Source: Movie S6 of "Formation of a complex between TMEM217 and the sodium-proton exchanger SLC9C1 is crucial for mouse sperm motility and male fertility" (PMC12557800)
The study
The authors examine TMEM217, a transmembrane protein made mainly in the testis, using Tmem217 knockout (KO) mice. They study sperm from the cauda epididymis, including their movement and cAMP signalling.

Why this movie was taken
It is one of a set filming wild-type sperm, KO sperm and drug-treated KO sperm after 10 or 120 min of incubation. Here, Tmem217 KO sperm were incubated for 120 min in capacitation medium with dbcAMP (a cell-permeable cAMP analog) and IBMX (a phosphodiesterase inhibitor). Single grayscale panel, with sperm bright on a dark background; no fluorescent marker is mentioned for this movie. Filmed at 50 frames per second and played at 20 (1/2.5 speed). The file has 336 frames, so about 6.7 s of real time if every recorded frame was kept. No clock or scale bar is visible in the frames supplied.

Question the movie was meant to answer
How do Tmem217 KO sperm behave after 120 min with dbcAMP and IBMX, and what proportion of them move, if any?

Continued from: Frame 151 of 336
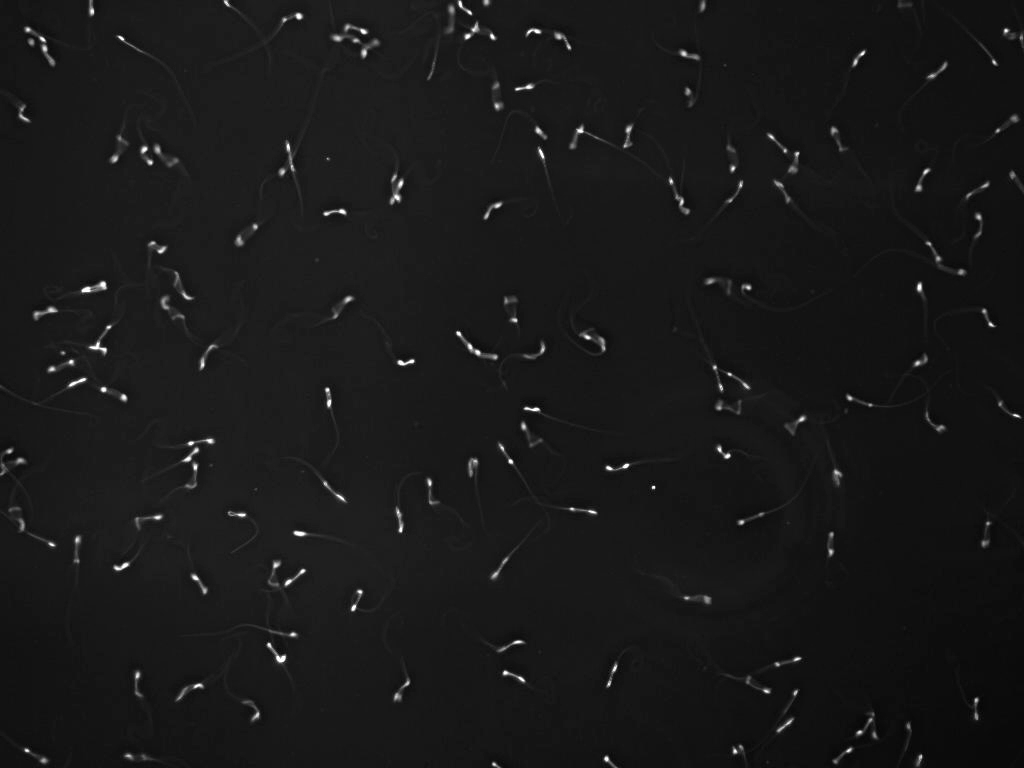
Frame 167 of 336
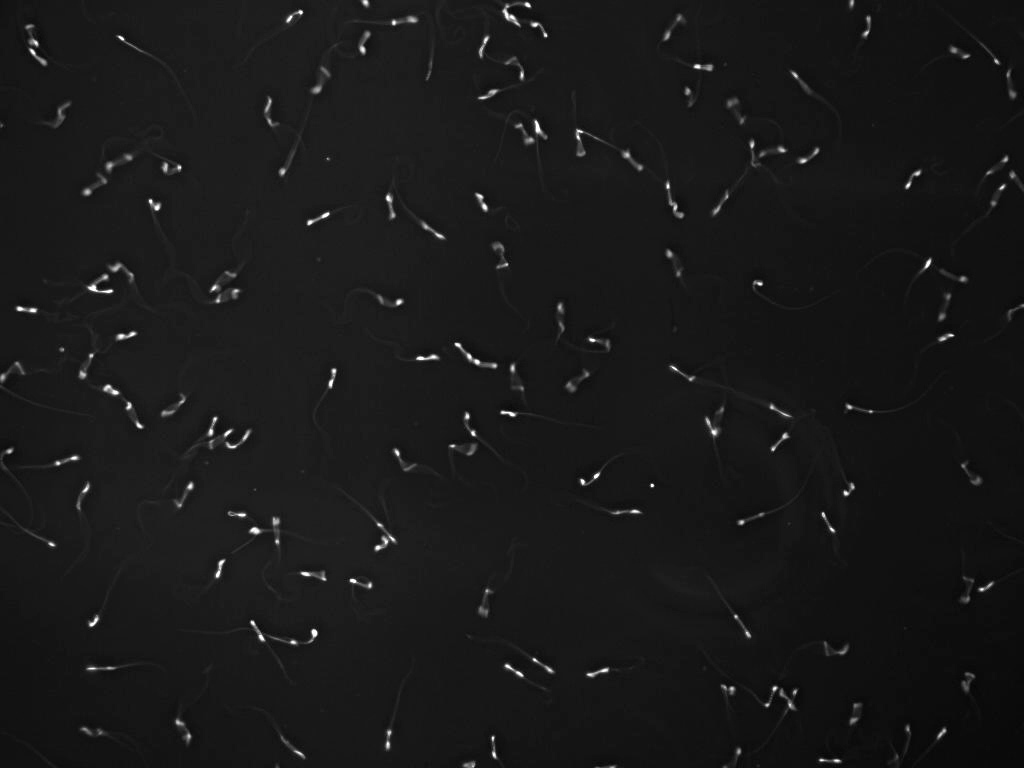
The KO flagella are probably beating in differently oriented planes, so the bend we see does not always measure motor output. One sperm beside the fixed hooked-tail cell moves forward steadily, about three-quarters as far as a wide-beating neighbour in 0.32 s, although its tail looks almost straight throughout. An idle axoneme could not drive that. The beat is probably seen edge-on, as mouse sperm bend mostly in one plane and can roll. By contrast, a nearby cell with gentle tail waves creeps only about a third as far as the wide-beating one, so its thrust does look low, although motion toward or away from the lens would be missed.

Three sperm at the left remain clustered with their tails alongside one another, beating yet advancing more slowly than the fast free swimmer. They could be lightly attached or simply swimming alongside each other, so small-scale adhesion remains possible.

The hooked-tail and other fixed cells do not recover; the estimated motile majority stands.

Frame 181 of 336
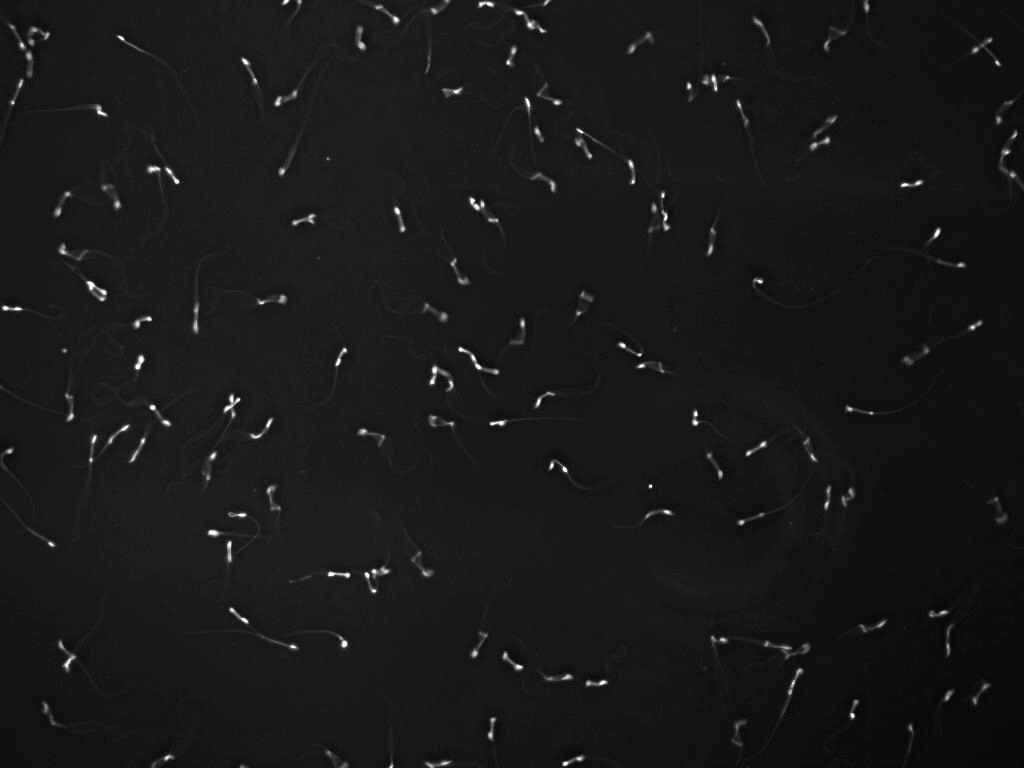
Three of these KO sperm are swimming as a loose group, each driven by its own axoneme. Over 0.28 s, the cells clustered at the left creep forward with tails alongside one another. Two heads stay in contact through several bends and end crossed, showing that they can shift against each other, while the third keeps a small gap. That favours weak contact or shared swimming direction over a rigid clump. Their slow progress could reflect mutual drag or low thrust.

Just above them, two overlapping sperm separate. One moves off steadily; its partner hooks deeply near the head, then straightens on a heading rotated by perhaps 40°. A brief one-sided dynein bias, possibly from local calcium entry, would steer it this way, although contact with its neighbour could have helped. Because the hook relaxes, sustained hyperactivation is not shown.

A weak swimmer in the gap to their side still creeps with shallow waves. The folded and hooked-tail cells remain inert, so the estimated motile majority stands.

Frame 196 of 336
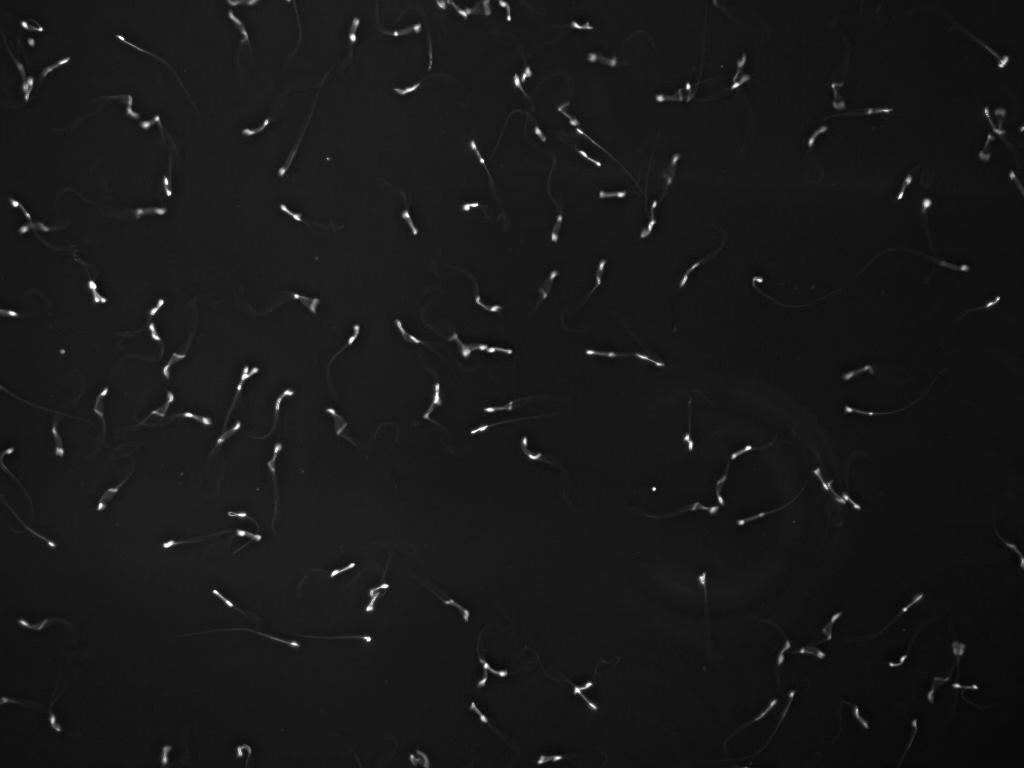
The KO sperm that share a path are still propelled by separately working axonemes. Over 0.3 s, the touching pair from the cluster at the left advances about a quarter of a tail length. Its heads go from crossed to a fork, part briefly and fork again while the tails overlap, and the third cell follows at a similar pace. The association lasts without holding the heads rigidly, so either flow coupling between nearby tails or weak contact could maintain it.

A swimmer beside a fixed, straight-tailed sperm arches near its head, reverses, then arches the same way about 0.16 s later. That is near 6 Hz, within the earlier range, and suggests sustained dynein switching and ATP supply. Two well-separated cells nearby keep tilting from side to side but hardly advance, so poor progress does not require crowding. Low thrust, glass contact or an out-of-plane path could explain them.

The folded, hooked-tail and other fixed cells do not recover, leaving the estimated motile majority unchanged.

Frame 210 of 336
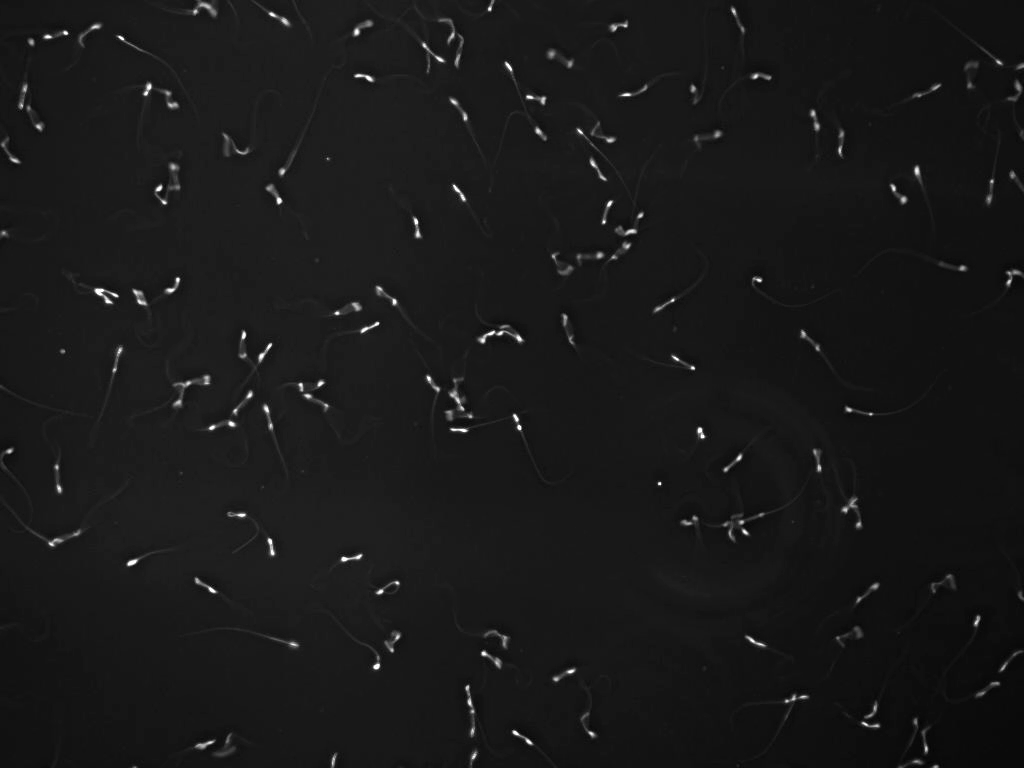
The heads of the KO pair that had stayed in contact move apart by the cells' own beating. Over 0.28 s both cells keep advancing, and after one midpiece bends sharply, the gap between the heads roughly doubles, though the tails still cross and the third cell keeps following. This favours flow coupling or weak tail contact over firm adhesion at the heads, without showing that the group is breaking up.

A swimmer at the far left meanwhile runs up to the head of an immotile, straight-tailed sperm without moving it, so that cell is probably attached to the glass, unlike the immotile cells that neighbours have dragged or swivelled.

Above the pair, one sperm swings its head widely while advancing, whereas a neighbour with a gently curved tail covers about half as far. Both presumably received the same drugs, so ATP supply, PKA response or swimming plane probably differs. The fixed cells still do not recover, so the estimated motile majority holds.

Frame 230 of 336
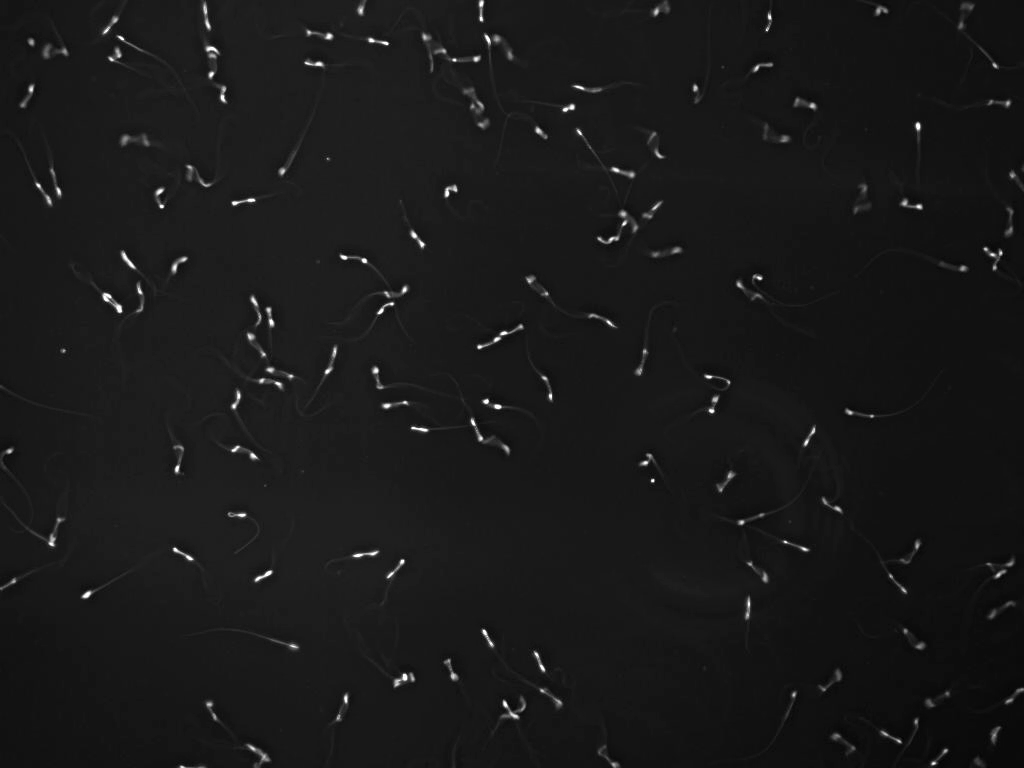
The KO sperm are crossing and dispersing under their own power, without lasting adhesion in most encounters. Over 0.4 s the central cluster spreads out. Just above it, one sperm curls, straightens and leaves past two oncoming cells, whose heads pass within a head length of its midpiece without catching.

The three-cell group at the left still advances together. The gap between its leading heads widens and then narrows, so the spread is not a separation. Flow coupling or weak tail contact could produce such a flexible association.

Further up, a sperm hooks deeply near its head, straightens and hooks again, yet barely travels. Strong bending without progress fits hyperactivation through CatSper calcium entry, but glass contact or rolling could also explain it. Another swimmer turns by more than 45° beside a fixed, straight-tailed cell, which is not displaced.

The hooked-tail, folded and other fixed cells do not recover, so the estimated motile majority stands.

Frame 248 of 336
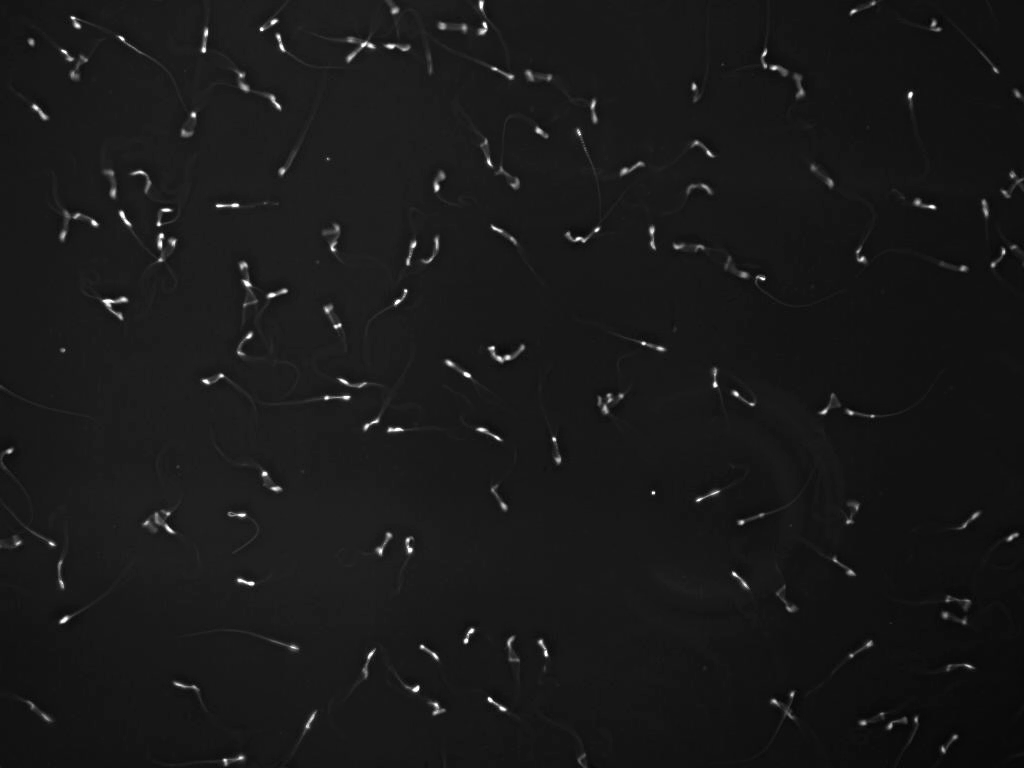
The KO sperm appear to use lopsided bending to change course. Over this 0.36 s, a sperm at left centre swings its head from a leftward heading through roughly a right angle, then left and partly back, at about 3 Hz with little net travel. Below it, another curves through a similar angle, while a third crosses behind on a nearly straight path. Local calcium entry could bias some flagella this way, though brief glass contact is possible, so sustained hyperactivation remains unproven.

Two sperm with almost straight tails creep steadily head first. Their beats are probably shallow or seen edge-on, and they count as motile despite looking stiff.

The crossed central pair separates as one outruns the other. The leading heads of the three-cell group also spread apart, but they have closed again before. A swimmer reaches the head of a fixed sperm at the right without shifting it. The hooked-tail and other fixed cells do not recover; the estimated motile majority stands.

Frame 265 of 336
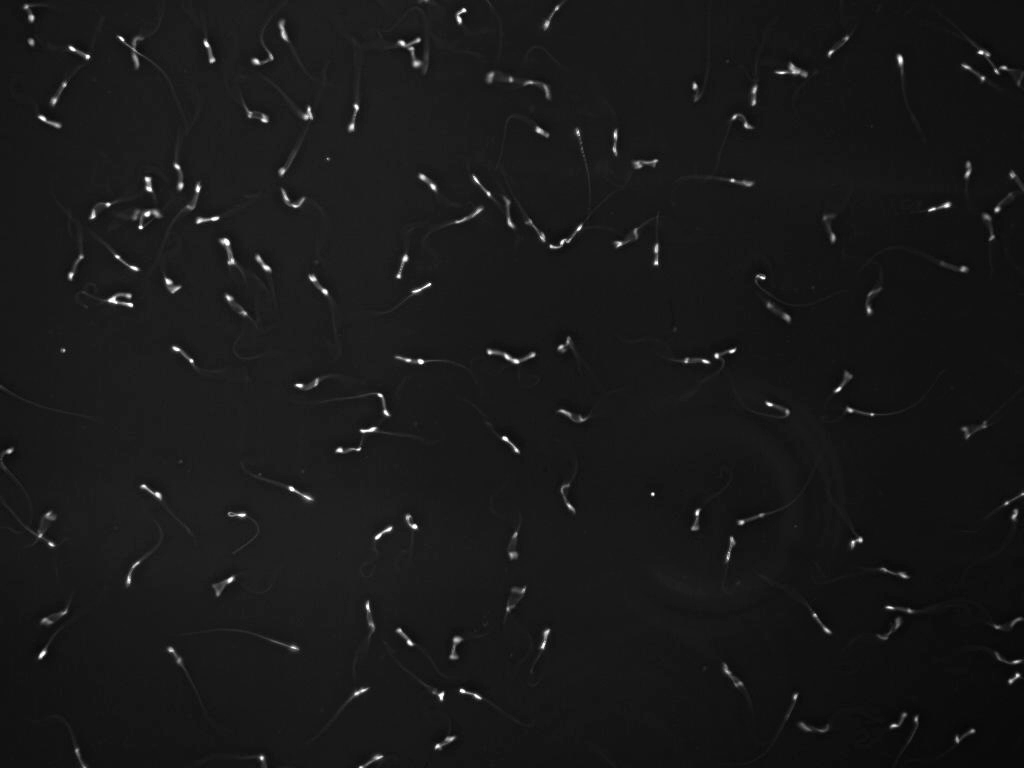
The KO flagella can make very deep bends, but depth alone does not show hyperactivation. Two central sperm slide past each other in opposite directions. One bends its midpiece nearly at a right angle to one side, straightens, then bends as sharply to the other about 0.2 s later while still advancing. Opposing dyneins therefore both drive large bends, so this beat is deep without being clearly one-sided.

Lower down, another sperm repeatedly curls almost into a ring and straightens, with rings about 0.16 s apart (near 6 Hz) and little net travel. That better matches hyperactivation with CatSper calcium entry, although glass contact could also hold it back.

The three-cell group at the left still creeps forward together. Its leading heads do not keep diverging, and the third cell closes up behind them, favouring flow coupling or weak tail contact over a chance crossing.

The folded, hooked-tail and other fixed cells do not recover; the estimated motile majority stands.

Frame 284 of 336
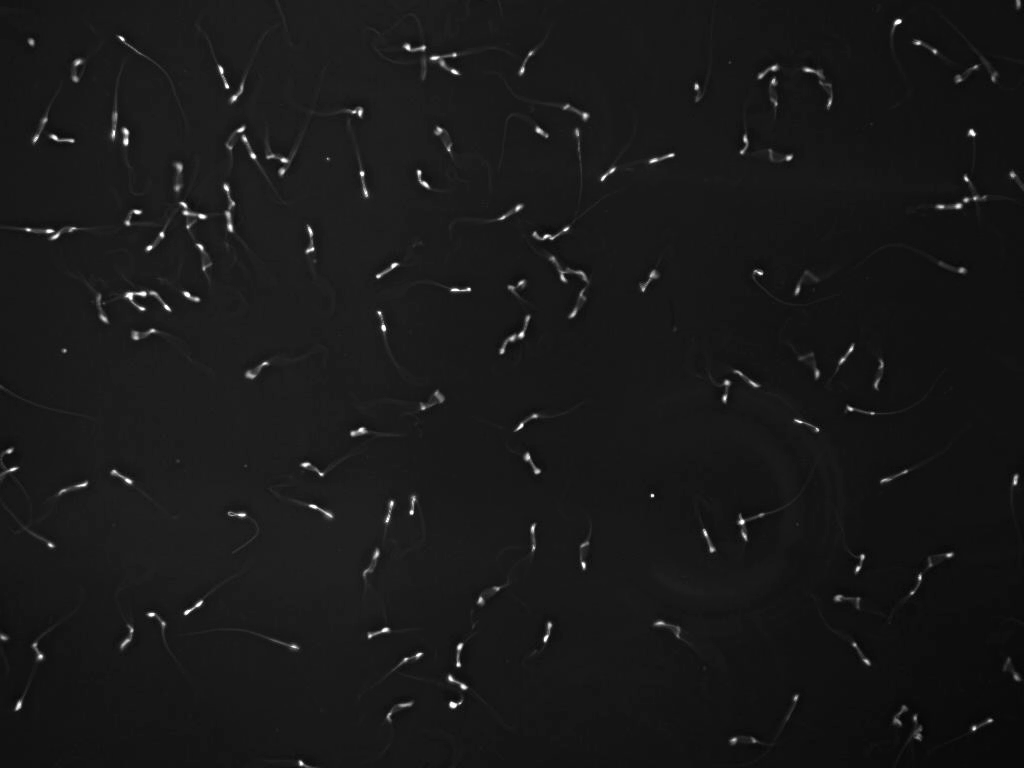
The KO sperm can steer while still making headway, so turning is not just a stuck head pivoting. Over 0.38 s, one swimmer left of centre arches its midpiece repeatedly, advances several head lengths and turns its heading by well over 45°, its tail realigning behind it. A temporary imbalance between opposing dyneins, perhaps from flagellar calcium, probably causes this. A sperm to its upper left travels a similar distance on a nearly straight path, mostly with modest bends. dbcAMP and IBMX therefore appear to sustain beating without imposing one waveform.

At the left, a forked pair beats vigorously but advances only slightly: its two heads and midpieces open and close like scissors while they stay joined where the midpieces end. Other sperm swim close by it. Two cells held together along their tails could move like this, and so could one malformed sperm with two heads. A swimmer also reaches the head of a fixed sperm right of centre without shifting it, suggesting that the fixed cell is attached to the glass.

The hooked-tail, folded and other fixed cells do not recover; the estimated motile majority stands.

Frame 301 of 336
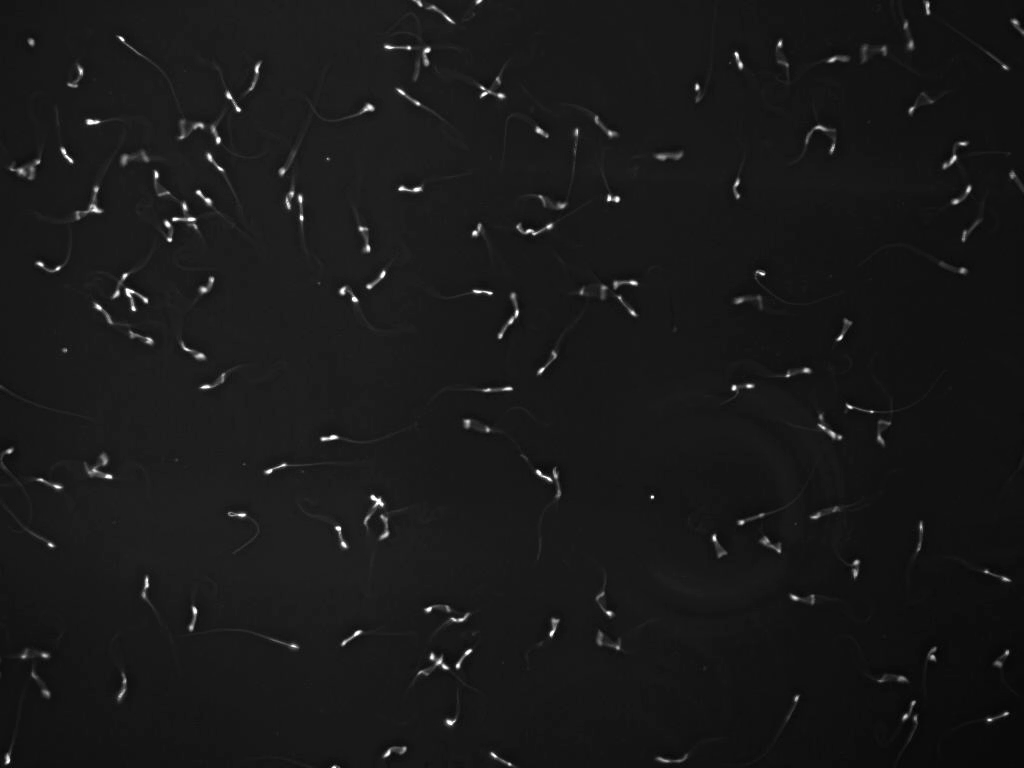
The KO sperm show again that the bend visible from above is a poor guide to thrust. Over 0.34 s, two sperm left of centre creep in the same direction, each covering only about a third of a tail length. The upper one stays nearly straight, while the lower one hooks, straightens, arches and straightens again, with straight phases about 0.12 s apart (near 4 Hz if they are opposite half-beats). Dynein is clearly switching in the lower cell. Its modest progress may mean that its bends propagate poorly along the tail, while the upper cell is probably beating edge-on or with small amplitude.

Several heads remain bunched at the left, bending continually. One sperm creeps out of the group, so its contact was partial and reversible, but the forked pair stays joined at the base of its two midpieces while the heads part and close. Elsewhere, a cell that overlapped a fixed sperm right of centre clears it without shifting it.

The hooked-tail, folded and straight-tailed cells still do not recover, and beating elsewhere does not fade, so the estimated motile majority stands.

